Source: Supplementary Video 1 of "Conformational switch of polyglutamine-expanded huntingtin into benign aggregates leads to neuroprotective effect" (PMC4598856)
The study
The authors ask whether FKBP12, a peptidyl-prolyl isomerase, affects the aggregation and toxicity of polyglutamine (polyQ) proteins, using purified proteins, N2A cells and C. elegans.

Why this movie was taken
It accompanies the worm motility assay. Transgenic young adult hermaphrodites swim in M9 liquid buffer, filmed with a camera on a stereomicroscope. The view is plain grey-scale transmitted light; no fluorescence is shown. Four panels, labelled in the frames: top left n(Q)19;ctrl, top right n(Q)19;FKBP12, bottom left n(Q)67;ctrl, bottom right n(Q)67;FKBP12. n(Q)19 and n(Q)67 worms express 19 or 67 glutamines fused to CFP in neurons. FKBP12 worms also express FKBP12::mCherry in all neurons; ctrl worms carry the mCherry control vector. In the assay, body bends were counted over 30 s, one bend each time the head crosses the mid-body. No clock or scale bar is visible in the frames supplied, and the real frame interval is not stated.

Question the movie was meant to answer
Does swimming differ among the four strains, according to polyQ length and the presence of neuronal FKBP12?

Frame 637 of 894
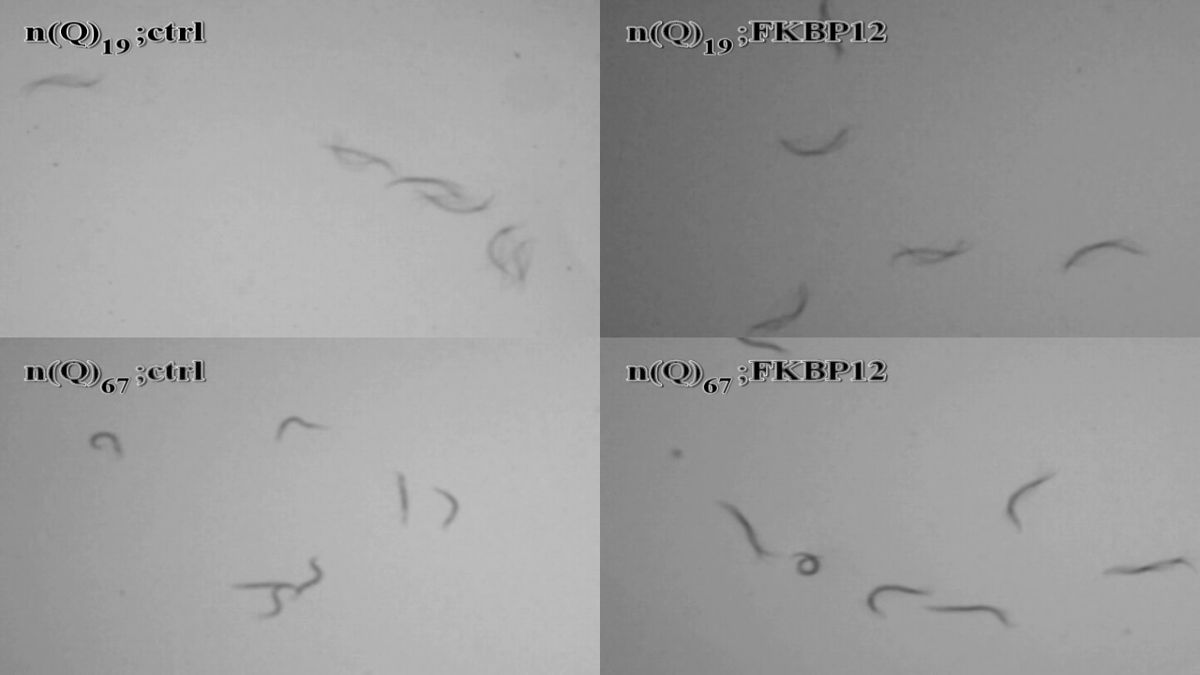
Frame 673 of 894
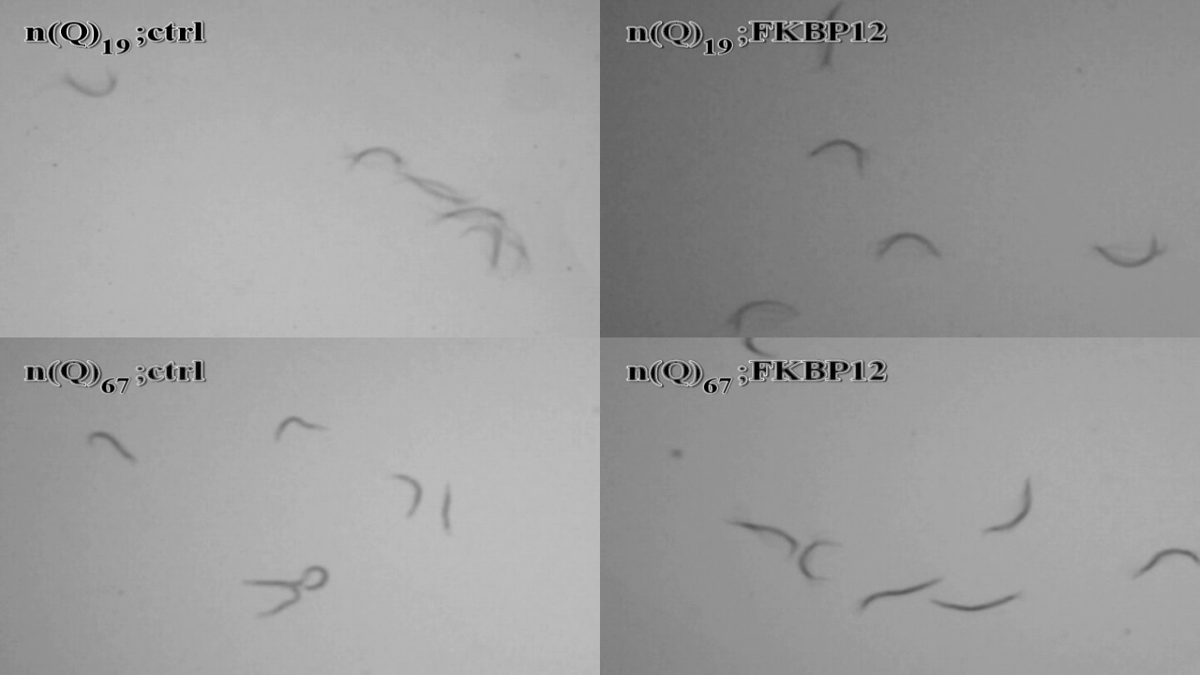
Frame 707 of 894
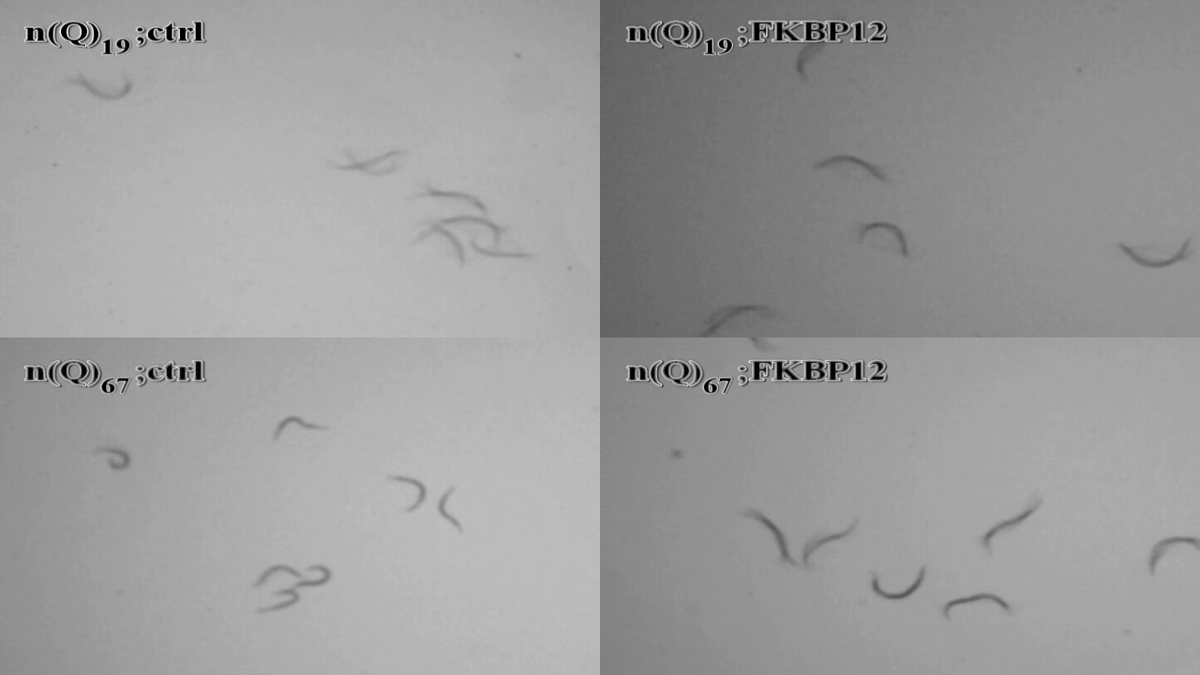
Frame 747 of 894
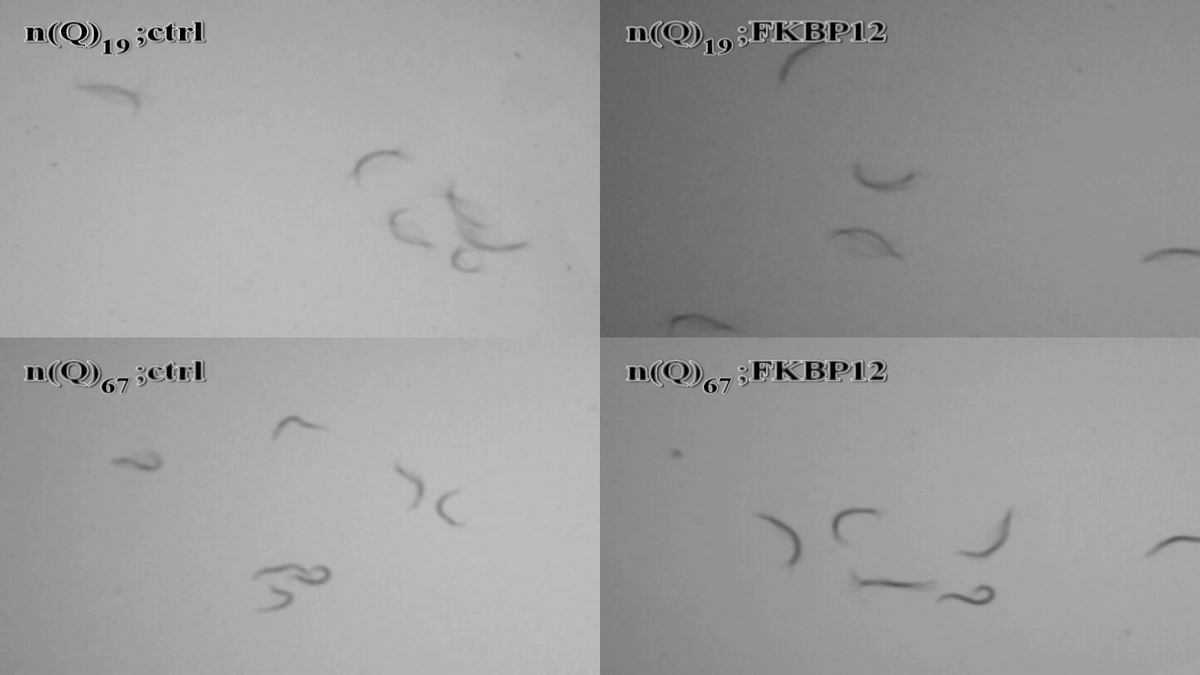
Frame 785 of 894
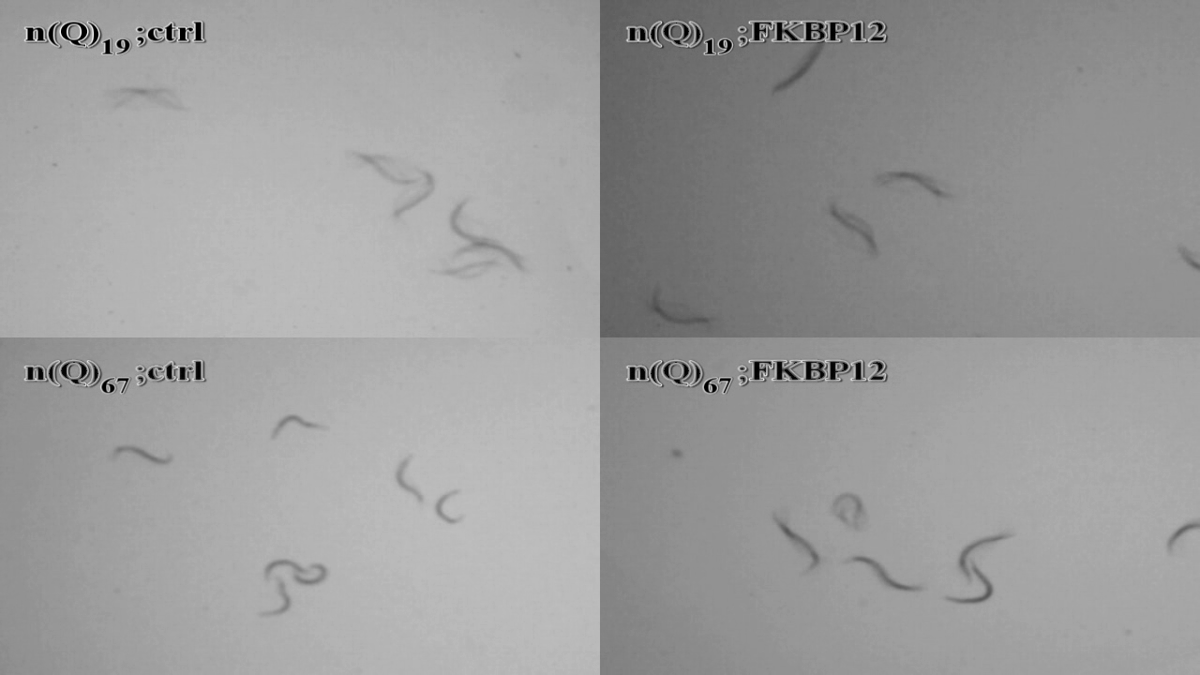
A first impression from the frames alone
An irregular Q67;FKBP12 worm may be entrained by a rhythmic neighbour it touches. Frames: the neighbour is ringed at 612 and 637. By 663 it has opened and touches the end of the leftmost worm. While close to it (about 689-714) it cycles in about 23 frames, against about 24 for the leftmost. Apart again (740-765), it holds a C and re-rings. In the final cluster the two lie as nested C shapes (867, 893), and both return to a bend in about 22 frames. Established knowledge: C. elegans bending depends on proprioceptive feedback, so an imposed bend can influence the rhythm, and crowded swimmers can synchronise by contact. Inference: Q67 may leave the oscillator able to follow an external mechanical cue while failing to trigger itself. Against this, the worm also opens from its ring near 785 without obvious contact, and one pair could match by chance.

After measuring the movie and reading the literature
Touching worms match beats mostly by coincidence
A worm that sometimes curls up seems to copy the swimming beat of a worm it touches, but it had already kept that same beat for about ten strokes beside a slower worm it also touched, so the beat is most likely its own.

In the Q67;FKBP12 panel an irregular worm (B), which sometimes curls into a ring, seemed to take up the beat of a steady neighbour (A) when they touched. The first reader proposed that a damaged oscillator was following an outside mechanical cue.

Much of what was seen is real. B is ringed until about 645, unrolls, and A's end meets it at 663-669 and 683-691. It then cycles at 26-30 frames against A's 22-24, holds a C, rings again, opens at 785, and ends nested beside A, both at 22-26 frames.

The limit comes first. In the last cluster A and B have nearly equal natural periods, so two free worms would score PLV 0.98 over those 56 frames; the observed 0.94 cannot decide. No driven partner is available.

The best natural control is earlier. In frames 1-215 B lay against worm C, touching it in 44% of frames. C beat every 27 frames, B every 21.5, in 18 of 18 measured same-sign cycles (18-26 frames). Their phases slid apart by 1.69 cycles, just what free oscillators would do. So B can trigger itself, at A's period (20.5-22.5), and this one partner did not pull it.

Matching also needs no contact. In 663-717 B was as locked to distant worm D as to A (0.84, 0.83), and A and D, never touching, pass 0.8 in 27% of windows. The final in-phase match was in place from 809, A and B 32-50 px apart. The two contacts have opposite phase.

Contact did not reliably end pauses. Of 8 long holds, 6 ended with A at least 20 px away and 2 with A within 9.5 px; 2 holds began just after contact. B was already uncurling at 647, before contact.

Several measurements went the other way. A-B phase locking was higher when they were close (r=-0.59), better than every circular shift; B's cycles were shorter then; A cycled slower near B (23.3 v 20.9 frames); and in 6 of 9 brief contacts B switched within 10 frames. Few independent episodes contribute, ringed pauses lower both closeness and locking, and a swimming worm switches every 11 frames anyway, so a modest steric effect remains possible. It would be the known kind of contact synchrony, recalled but not openable.

The best account is two swimmers of similar period, one of which pauses. Bent rests between bouts are described in C. elegans. The paper reports only bends per 30 s. Whether Q67 causes B's pauses is untested. With one movie and one A-B pair, the finding is ordinary.

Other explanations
1. Ordinary steric gait synchronisation of two touching swimmers, mainly 837-893. For: PLV 0.94, stable phase over about three cycles, nested bodies; PLV-closeness link and A slowing near B. Against: in-phase from 809, before contact; free worms would give 0.98; B-C contact gave none. About 15%.
2. The first reader's entrainment: a Q67 oscillator unable to trigger itself that follows an outside cue. For: B goes from ring to cycling as A arrives (647-685); PLV rises with closeness. Against: B self-cycled at 21.5 frames, ignored a touching 27-frame partner, began uncurling before contact, restarted untouched at 785, and held a C right after contact at 531-537. About 4%.
3. Non-rhythmic touch arousal: touch ends a pause, then B uses its own rhythm. For: 2 of 8 holds ended with A within 9.5 px. Against: 6 of 8 did not, and one of the two (685) was a worm already uncurling at 647-651. About 5%.
4. Tracking or video artefact: duplicates and blur shift switches by about 2 frames; contacts and rings checked by eye. About 1%.

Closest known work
Nearest opened: PMC7478975 (read at search terms). C. elegans swimming is interrupted by short rests, 'posing', motionless in a bent posture, down to sub-second scale. Same: B's C holds between swimming bouts. Differs: not polyQ worms; full rings not described in the passages read. Nothing is left as new beyond one worm's ring-shaped pauses, which I did not test as a strain effect.
PMC2834598 (opened, abstract passages only): episodic swimming alternating with quiescence in liquid. Differs: genetics of quiescence, no contact.
PMC8560089 (opened at search terms): relaxation oscillator with switching at proprioceptive thresholds and phase response to brief muscle inhibition. Makes mechanical resetting plausible. Differs: single worms, optogenetic perturbation, no partner.
PMC4024915: my recalled id for 'Gait synchronization in C. elegans' (Yuan et al. 2014), NOT opened (not in the open collection). From memory it reports steric synchronisation of close swimmers; a lead, not a test.
Searches for worm contact synchrony returned nothing closer.

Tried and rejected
Skeleton end-matching through rings scrambled B's bend sign; replaced by left/right apex position with ring frames treated as holds. Time-shifting A as the only null is weak because A is almost periodic, so non-touching worms were added. By that time-shift null alone, B-A PLV in windows starting 661-697 looked unusual (0.01-0.03), but it does not separate contact from B simply being in a swimming bout, and worm D matches as well. The near/far split of B's regular cycles was dropped: it split on minimum gap, leaving 3 far cycles (mean 21.3 v 24.8 near) and omitting frames 1-215. Worm G's cycles were unreliable (missed crossings). The A-D windows test only that chance matching is common, not that A and B are uncoupled.

